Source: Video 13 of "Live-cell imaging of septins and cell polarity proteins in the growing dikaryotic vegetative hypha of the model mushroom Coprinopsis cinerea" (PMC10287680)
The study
The authors tag septins, cell polarity proteins, F-actin and nuclear proteins with fluorescent proteins and film them in living dikaryotic hyphae (two nuclei per cell), which grow at their tips and form clamp cells, small side outgrowths associated with cell division.

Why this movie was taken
To follow the kinase CcCla4 and a septin together in one hypha. Strain Dik#15 expresses CcCla4-EGFP (green) and mCherry-CcCdc12, a septin (red); tagged proteins are expressed in addition to the native ones. Spinning-disk microscopy, hyphae under a coverslip on an agarose pad. After a title card, four stacked panels show, top to bottom, bright field (BF), CcCla4-EGFP, mCherry-CcCdc12 and the merge. Yellow arrowheads mark where a clamp cell emerges; white arrowheads mark where the hyphal tip burrowed into the agarose pad. One image every 20 s for 3 h, shown at 20 frames/s. Scale bar 10 µm. No clock is visible in the panels.

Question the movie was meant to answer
Where and when are CcCla4 and CcCdc12 found as the hypha grows and forms clamp cells, and how do their positions relate to each other?

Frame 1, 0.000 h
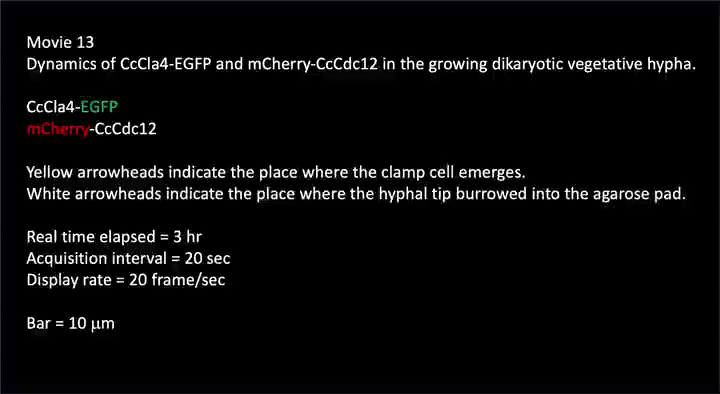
The dikaryotic hypha of Coprinopsis cinerea is a walled tube that extends only at its tip, where vesicles deliver membrane and wall material, and each apical cell carries two genetically different nuclei. In mushroom dikaryons, when these nuclei divide, a clamp cell buds from the hyphal flank and grows backward. One nucleus divides toward the clamp, septa then close off clamp and subapical cell, and the clamp fuses with the cell behind to return its nucleus, so every compartment keeps both types.

Two proteins are followed here. CcCla4 is a PAK-family kinase; in yeasts and other fungi its relatives act downstream of the GTPase Cdc42 and help organise septins at growth sites. CcCdc12 is a septin, a subunit of filaments that assemble beneath the membrane into caps, collars and rings. Both tagged copies supplement the native proteins, so they report location, not the effect of losing either. The experiment asks whether kinase and septin share the tip, the emerging clamp and the septa, and which arrives first.

This frame is only the title card, so the hypha's state cannot be judged yet. The card warns that the tip burrows into the agarose, where signal loss could simply mean it left focus.

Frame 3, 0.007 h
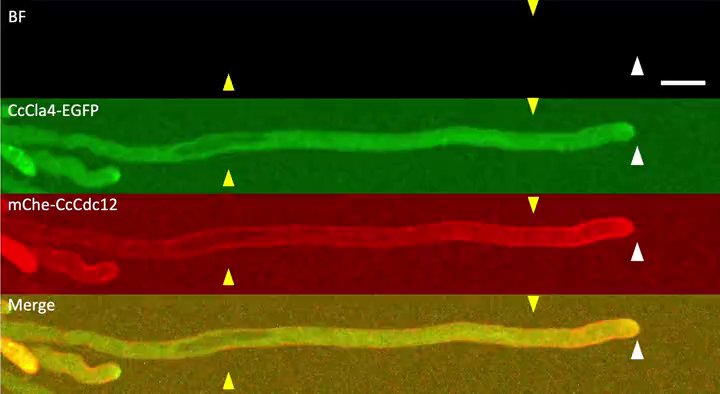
The leading hypha is already polarised, with the two proteins arranged differently. CcCla4-EGFP fills the cytoplasm and is somewhat brighter at the apex. A shorter neighbouring hypha shows this more clearly, with a bright spot at its end, consistent with a kinase that is mostly soluble and partly recruited to the membrane where growth is directed, probably by active Cdc42. mCherry-CcCdc12 instead outlines the flanks as thin cortical lines, strongest in the front part, suggesting that septins assemble under the membrane there and become sparser behind. So the two overlap near the tip, but the septin extends further back along the cortex.

Further back, both proteins are excluded from an elongated zone near the rear arrowhead. This is probably the nuclear pair: in this study's strain with a nuclear marker (Supplementary Video 9), the two nuclei lie end to end like this at a clamp site. Without a marker here, vacuoles remain possible.

Neither arrowheaded flank shows a clamp bulge or a distinct focus of either protein, so no outgrowth is visibly marked yet. With only one image of the hypha, growth cannot be judged.

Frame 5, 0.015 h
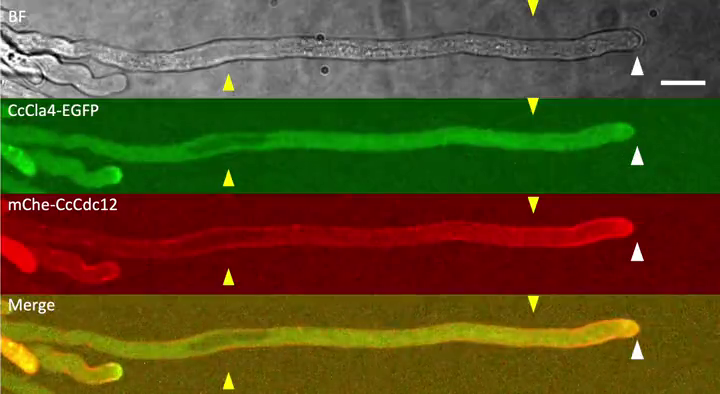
Over about half a minute the hypha keeps its polarity without measurable elongation. CcCla4's tip enrichment and CcCdc12's cortical lines stay put, so both patterns outlast a single exposure. That is too short to call growth stopped, and the bright-field outline reaching slightly past the fluorescent tip is probably a panel offset, since the neighbour shows it too.

Bright field, now visible, shows granular cytoplasm along much of the hypha but a smoother stretch near the rear arrowhead, where two elongated zones lying end to end exclude both CcCla4 and CcCdc12. This fits paired nuclei, which keep granules out without the sharp outline a vacuole would have, though no membrane is resolved.

The short neighbour keeps CcCla4 concentrated at its apex, while CcCdc12 is more apparent along its flanks just behind. Its kinase is probably held at the active growth zone, with septins stabilising the adjacent cortex.

Neither marked flank bulges or gathers a focus of either protein, so clamp formation is not yet visible.

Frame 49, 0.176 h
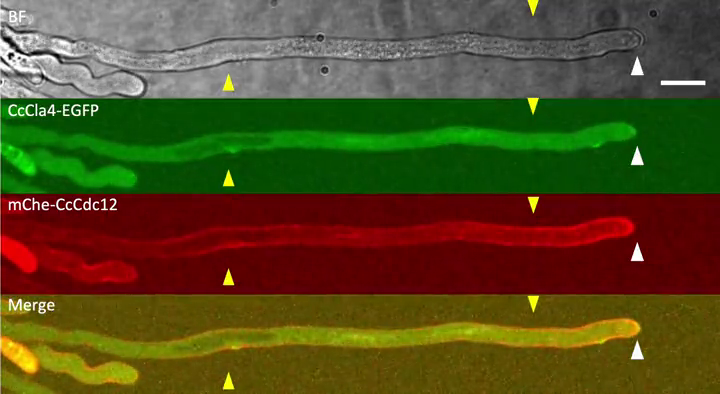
CcCla4 is now marking the rear clamp site before an obvious outgrowth exists. A small cortical focus appears on the flank at the rear arrowhead by about 0.06 h, strengthens to about 0.12 h and persists, beside the junction between the two zones that exclude both proteins. Only a slight swelling, at most, accompanies it. CcCdc12 already lined this flank and at first thickens only slightly. By 0.176 h it forms a streak overlapping the kinase and extending just tipward, about 1.4 times as bright as the neighbouring flank. So the distinct kinase focus is seen first, probably through local Cdc42 activation that redirects secretion to this patch, though a weak early septin pool cannot be excluded.

A second CcCla4 focus forms by about 0.12 h on the flank just behind the main tip. It lies ahead of the front arrowhead and on the opposite side, so it is not evidently that clamp. The main tip barely advances while its apical CcCla4 weakens, which may mean polarity is being redistributed.

The short neighbour extends about 4 µm even as its CcCla4 crescent fades, possibly because the tip leaves focus. Its CcCdc12 stays along the concave flank behind, consistent with septins held by the curved cortex rather than travelling with the apex.

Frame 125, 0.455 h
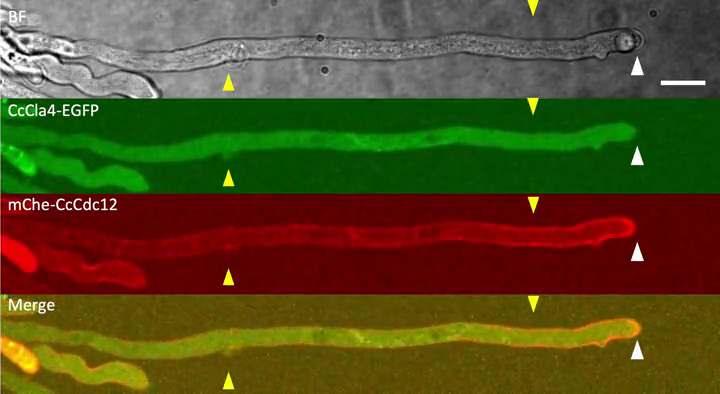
The rear clamp is growing out while the nuclei beside it probably divide. CcCla4's focus shifts outward to a peak near 0.27 h, about twice the nearby signal, then disperses by about 0.35 h, leaving a small bulge with roughly cytoplasmic signal. This fits a brief burst of polarised secretion, though the clamp could also be curving out of focus. CcCdc12 forms a stronger streak, mainly just tipward of the kinase, and outlasts it as a patch at the bulge's base, probably supporting the neck.

The two elongated zones that excluded both proteins fill in abruptly near 0.29 h, and CcCdc12's flank lines beside them fade. About six minutes later small ovals excluding the proteins appear on both sides of the clamp. Two run tipward at roughly 3–5 µm/min and a fainter one heads rearward. Most simply, the nuclei lost their barrier to cytoplasmic proteins in mitosis and the daughters rebuilt it. In this study's histone-labelled strain (Supplementary Video 10), a nuclear protein likewise disperses for about eight minutes and daughters then separate along the hypha. Chromosomes, and any nucleus entering the clamp, are not visible here.

Behind the main tip, the other CcCla4 focus also becomes a small bulge, with CcCdc12 along its edge, so local outgrowth is not limited to the arrowheaded sites. The main tip hardly advances in plane; its rounded bright-field profile suggests it is turning into the agarose. The front arrowheaded site remains without a bulge.

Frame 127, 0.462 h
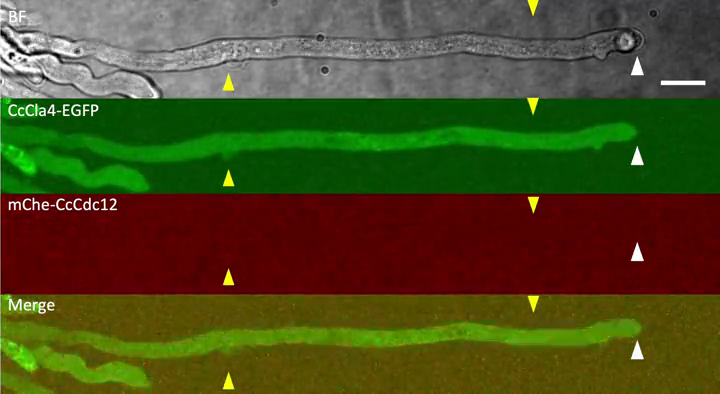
The apical cell is still moving its probable daughter nuclei tipward. The two small ovals excluding CcCla4 each advance about 3 µm over this short interval, too fast and too directed for growth to carry them, so motors on microtubules are the likely cause. CcCla4 otherwise remains cytoplasmic, without a renewed focus at the small rear clamp bulge or the bulge behind the main tip, and the outlines of both hyphae hold. The rear clamp therefore shows no second burst of kinase recruitment yet.

The loss of CcCdc12 signal is almost certainly a missed mCherry exposure, not septin disassembly. It vanishes at once from the cortex of the main hypha, from its neighbour and from the very bright cell beside them, including diffuse cytoplasmic signal. Septin filaments coming apart would release tagged subunits into the cytoplasm rather than erase them, and separate cells would be unlikely to do so within the same moment. Photobleaching or focus drift would not be so abrupt while CcCla4 and bright field stay unchanged. Septin position simply cannot be read at this moment.

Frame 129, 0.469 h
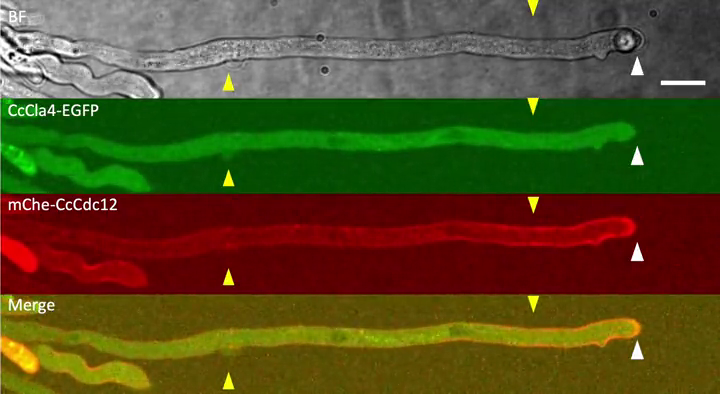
The septin cortex is intact, so the missed-exposure reading holds. CcCdc12 returns by the next image in the main hypha, its neighbour and the very bright cell alike, in the familiar places: faint along the rear of the hypha, stronger along the front flanks, and on the neighbour's concave side. Filaments rebuilding from soluble subunits would be unlikely to restore every cell so quickly and so exactly.

With septin readable again, the two tipward ovals exclude CcCdc12 as well as CcCla4, as nuclei would, and the leading one has moved on by about 2 µm. At the rear clamp a septin patch remains at the bulge's base without a kinase focus.

CcCdc12 also outlines the main tip and follows the edge of the small bulge just behind it, while CcCla4 stays mostly cytoplasmic there. Septins therefore can remain on the cortex without visible kinase enrichment, perhaps because assembled filaments turn over more slowly. The closed apical outline may be a true septin cap, or the wall of a tip turning into the agarose seen in section. Neither hypha measurably elongates.

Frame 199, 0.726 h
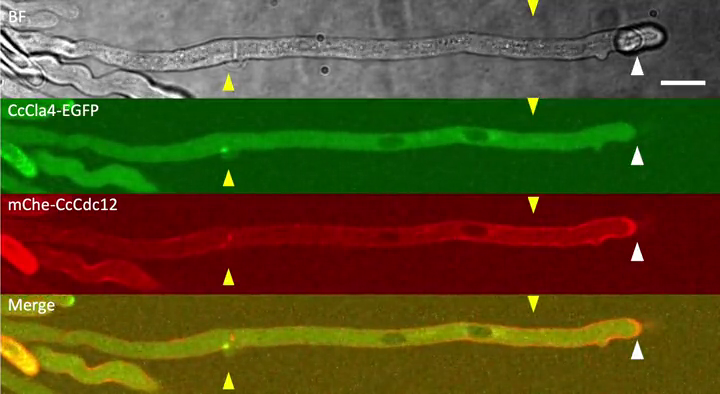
The hypha is now septating at the rear clamp. CcCdc12 gathers as facing spots on both flanks beside the clamp bulge by about 0.50 h and joins into a transverse band by about 0.55 h; bright field shows a cross-line there from about 0.60 h, most simply a septum. The band then shortens from the full width to a spot near the centre while staying bright, as a closing septal ring would, so septins probably help position or scaffold its wall synthesis. A shorter septin arm also lies along the clamp base, perhaps where the clamp is being closed off.

CcCla4 returns as a flank focus by about 0.58 h and persists, just behind the septum rather than on it. This second recruitment probably marks where the clamp meets the subapical cell, either the clamp's tip or a small answering peg, though fusion is not resolved.

The leading tip lengthens about 5 µm beyond its earlier outline in bright field, while fluorescence ends near its old position. It is therefore growing out of focus in the agarose, so the earlier apical septin outline was probably the bending wall, not a tip cap.

The two probable daughter nuclei slow and settle about 19 µm apart, well ahead of the septum, so the apical cell keeps a pair.

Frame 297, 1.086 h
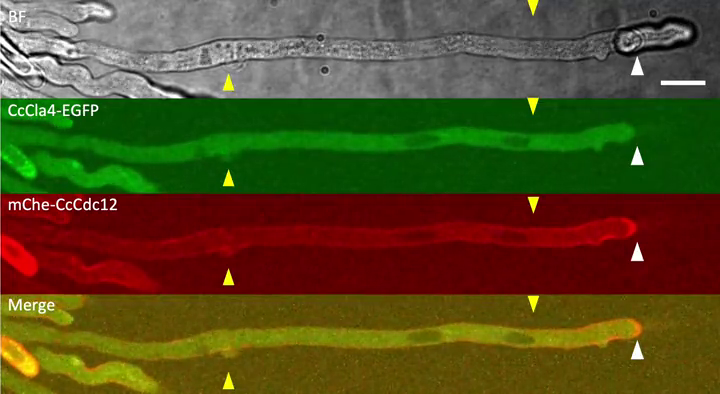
The apical cell is finishing work at the rear clamp and moving its probable nuclei toward the next division site. CcCla4's focus at the rear clamp lasts to about 0.91 h, fades by 0.97 h and is nearly gone by 1.03 h. Growth or fusion there has probably finished, though I cannot see the join. CcCdc12's septal band has dimmed away since about 0.8 h, but a modest septin patch stays at the clamp base.

The two ovals excluding both proteins barely move until about 0.85 h, then travel tipward, about 8 and 9 µm overall, while the tip lengthens about 7 µm in the agarose. A pair keeping pace with the tip fits nuclei, probably carried by microtubule motors. The leading oval nears the front arrowhead, where neither a bulge nor a focus has appeared. CcCdc12 still marks the bend rather than the advancing tip.

Behind the septum, small round bodies with clear outlines appear in bright field by about 1.0 h, probably the first vacuoles of the new subapical cell.

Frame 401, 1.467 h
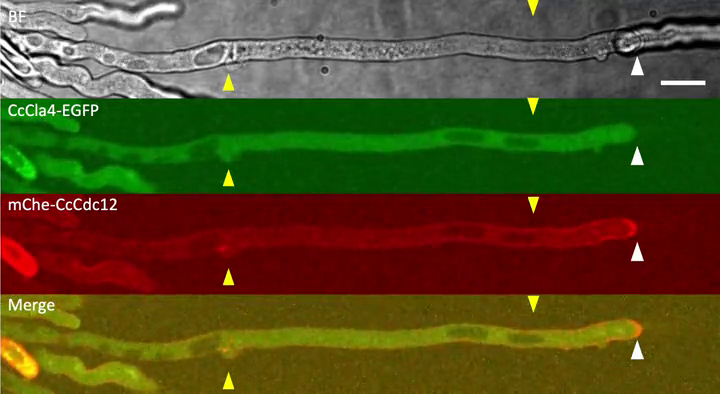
The subapical cell is becoming vacuolated while the apical cell draws its two probable nuclei together. Behind the rear septum, the small vacuoles enlarge until a large one nearly reaches the cross-line. CcCla4 is excluded from them, but the cytoplasm between them, and a narrow pocket of it against the septum, stays as bright as in the apical cell. The kinase pool itself is therefore not visibly depleted behind the septum; vacuoles are taking up the space, probably as cytoplasm goes to the growing tip.

CcCdc12's patch beside the clamp base sharpens into a brighter focus from about 1.3 h and persists without a matching CcCla4 focus. It may be a late septin deposit around the clamp junction, and it shows that septins can collect there after the kinase has left.

The probable nuclei stall until about 1.28 h. The trailing one then advances about 8 µm, the leading one barely 1–2 µm, closing the gap from about 20 to 13 µm near the front arrowhead. That could be pairing before division, but no clamp has appeared. The tip has grown out of view.

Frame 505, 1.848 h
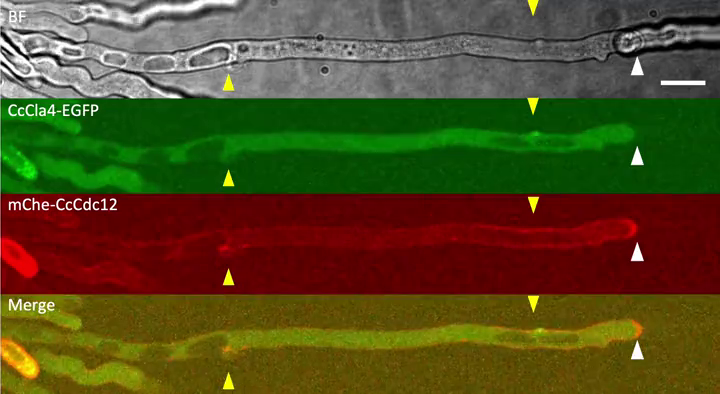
The apical cell is starting its next clamp where its two probable nuclei have met. The ovals excluding both proteins close their remaining gap and form one elongated zone at the front arrowhead by about 1.60 h. CcCla4 then gathers on the adjacent flank by about 1.72 h, over the middle of the pair, and brightens. By 1.85 h a slight bump has formed there in bright field. Pairing therefore comes before visible kinase recruitment, suggesting that the nuclei, or a signal linked to them, help position local Cdc42 activation. A shared upstream cue remains possible. The rear clamp also began beside such elongated spaces, strengthening their reading as nuclei.

CcCdc12 lines both flanks around the pair but has no distinct focus or ring matching CcCla4, so the kinase leads visibly at this site. Septins persist at the old clamp base without it.

Behind the rear septum, vacuoles now form a chain, confining CcCla4 to the remaining cytoplasm. Mitosis is not yet apparent.

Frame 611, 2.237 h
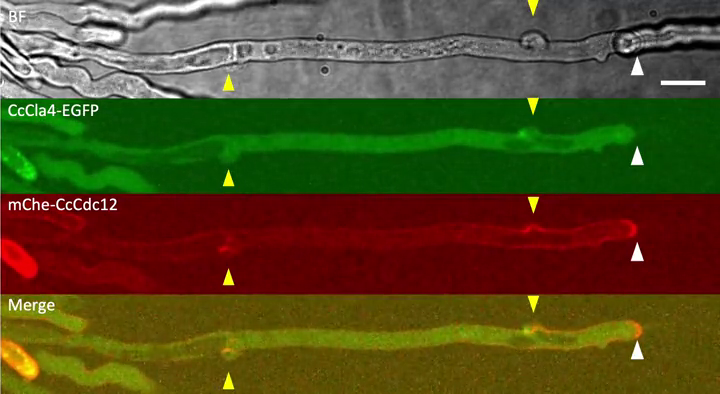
The apical cell is now building its second clamp, and the bulge is turning backward. The slight bump at the front arrowhead swells steadily into a rounded outgrowth about 7 µm long. CcCla4 stays on it, dimming near 2.1 h, and by 2.237 h is bright on the rear-facing side, probably where secretion is steering the clamp toward the subapical region. CcCdc12 forms a weak arch across the neck by about 1.95 h, while the bulge is still small, and by about 2.14 h it is roughly twice as bright as the opposite flank. As the kinase moves to the rear-facing side, the arch is left tipward of it. The kinase focus still came first, by about a quarter of an hour, with septins probably bracing the neck, as at the rear clamp. Part of the paired exclusion zone remains beside the clamp, but its rear portion is less distinct. Nuclear movement or division could explain that; neither mitosis nor a septum is resolved.

Behind the rear septum, the chain of vacuoles loses its cytoplasmic partitions after about 2.04 h, probably by fusion, squeezing CcCla4 into thin peripheral strands. Small vacuoles now also show just ahead of that septum, and CcCdc12 persists at the old clamp base.

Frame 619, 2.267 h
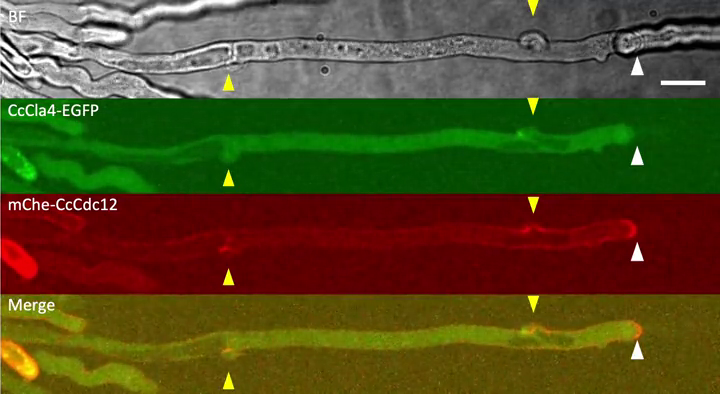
The apical cell is holding its second clamp in the backward-turning stage, with little change in under two minutes. CcCla4 stays on the clamp's rear-facing side, varying slightly in brightness, and CcCdc12 remains a small arch near the neck, immediately tipward of it. The two therefore occupy adjacent cortical zones with limited overlap, and the offset persists through every image. Most simply, the kinase marks the growing side while septins hold the cortex behind it.

The paired exclusion zone shows two parts beneath the clamp: a short one under its rear side and a longer one tipward, with a little cytoplasm between them. The rear part is therefore still present, so its earlier faintness was probably not loss through division. If these are the nuclei, they remain excluded regions beside the clamp, and neither can be seen entering it. CcCdc12 has formed no transverse band, as it did before the rear septum, so septation has not visibly begun here.

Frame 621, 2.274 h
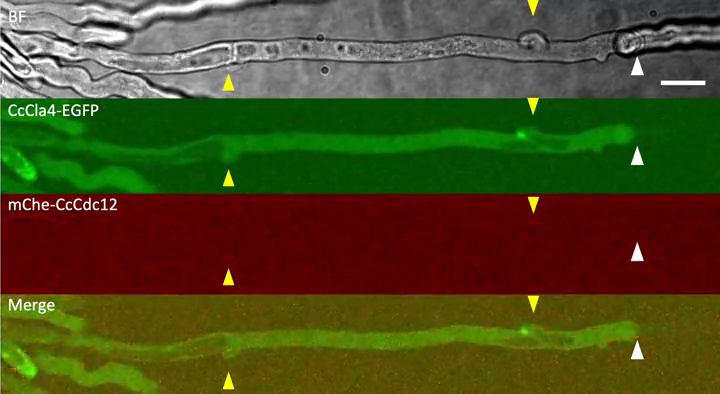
The second clamp keeps its growth polarity on the rear-facing side. CcCla4 remains concentrated there and looks a little more compact and brighter than just before, but its signal has flickered this much between neighbouring images, so this is not yet clear evidence of a new burst of recruitment. The clamp outline, the paired exclusion zone beneath it and the vacuoles on either side of the rear septum hold their places. Neither a septum nor entry of a probable nucleus into the clamp is visible.

CcCdc12 has not disassembled. As near 0.46 h, its signal disappears all at once from the neck arch, the old clamp base, the bend near the tip and the unrelated, very bright cell, including diffuse signal, while CcCla4 stays visible, so this is most simply another missed mCherry exposure. The kinase–septin offset at the clamp therefore cannot be tested here, and the lack of a septal band is uninformative until septin is readable again.

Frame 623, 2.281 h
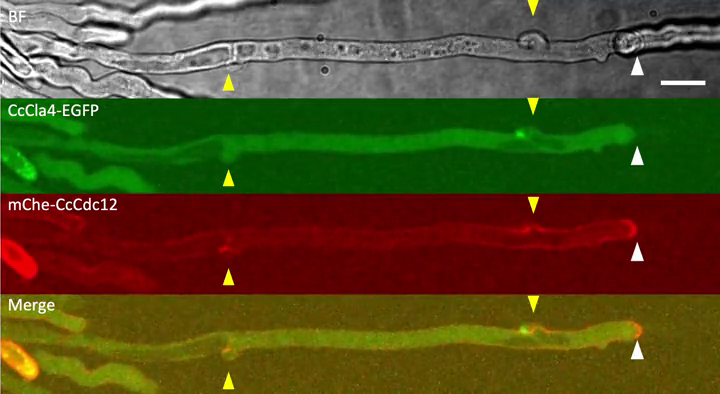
The apical cell still has its septin cortex, so the second missed-exposure reading holds. Within one imaging interval CcCdc12 is back at the neck of the second clamp, the old clamp base, the bend near the tip and the very bright neighbouring cell. Such exact, simultaneous recovery in separate cells would be hard to achieve by reassembling filaments.

With septin readable, the offset at the second clamp can be tested again and it persists. CcCla4 stays compact on the rear-facing side, while CcCdc12 forms a small arch immediately tipward and continues as cortical lines along the flanks beside the paired exclusion zone. This remains consistent with the kinase marking the growing side and septins holding the adjacent cortex, though position alone cannot show function.

CcCdc12 has formed no transverse band and bright field shows no new cross-line, so septation is still not visible here. The probable nuclei remain beside the clamp, with no visible entry.

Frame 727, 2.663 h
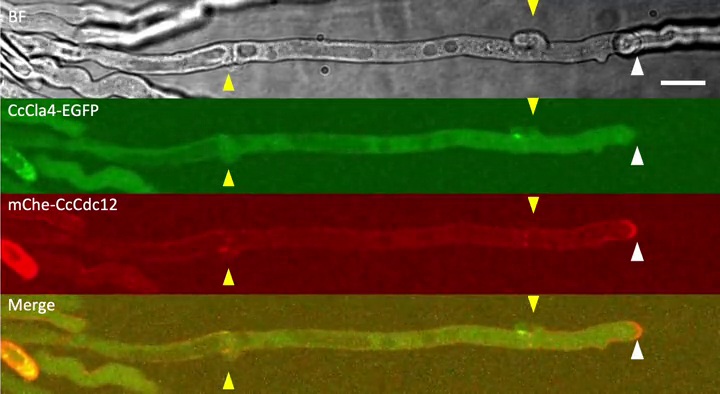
The apical cell's nuclei probably divide beside the second clamp, and septation then begins. The two exclusion zones fill in abruptly, the rear one near 2.36 h and the front one by 2.38 h, while CcCla4 is still bright on the clamp. CcCla4 then disperses by about 2.46 h, and CcCdc12's neck arch and flank lines fade slightly later, by about 2.55 h, while septin elsewhere persists, so this is not another missed exposure. From about 2.50 h a small oval excluding both proteins runs tipward into the bend and another runs rearward, as at the rear clamp. Together this fits nuclei losing their barrier to cytoplasmic proteins in mitosis and daughters rebuilding it, as labelled nuclei do in Supplementary Videos 9 and 10, though no nuclear marker is present here and entry into the clamp is not seen.

CcCdc12 reappears beneath the clamp as faint flank spots by about 2.55–2.60 h and as facing spots in a weak transverse band by 2.663 h, probably a septal ring forming. CcCla4 returns just behind it by about 2.64 h, again slightly after the first septin. The clamp has hooked further backward, so this focus probably marks its meeting point with the subapical cell; fusion and a clear cross-line are not yet visible.

Outlined vacuoles now occupy the hypha between the two clamps, as if this future subapical compartment is beginning to vacuolate. The rearward oval, without such an outline, parks among them about 30 µm behind the clamp.

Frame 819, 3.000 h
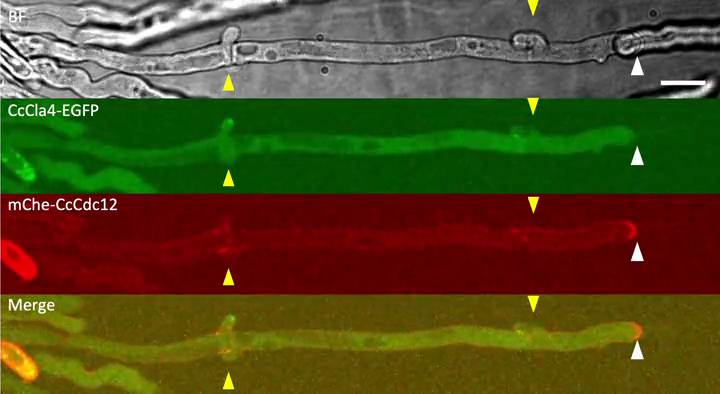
The subapical cell is starting a new side branch at the old septum while the second clamp finishes septation. CcCla4 appears by about 2.70 h as a flat focus on the flank opposite the old clamp, just behind the rear septum, before a clear outgrowth. From about 2.83 h a bud rises there and extends outward roughly 4 µm, fastest toward the end, with CcCla4 riding its tip. In bright field the septum runs along the tipward edge of the bud's base, so the bud opens from the subapical side, out of the narrow pocket of cytoplasm left between vacuole and septum. CcCdc12 strengthens around the bud's base and side by about 2.93 h without capping it, so kinase again marks the growing apex and septin the cortex behind; in Aspergillus, septins likewise form rings at emerging branches [PMC3653863]. The old clamp base keeps its own septin focus across the cell.

At the second clamp, CcCdc12's transverse band is clearest around 2.72–2.78 h, then shrinks to a central spot and dims as a faint cross-line appears beneath the clamp, supporting septum formation. CcCla4's focus just behind it outlasts the strong band but fades by 3.0 h, consistent with clamp fusion ending, although the join is unresolved. The compartment between the clamps keeps its round vacuoles.

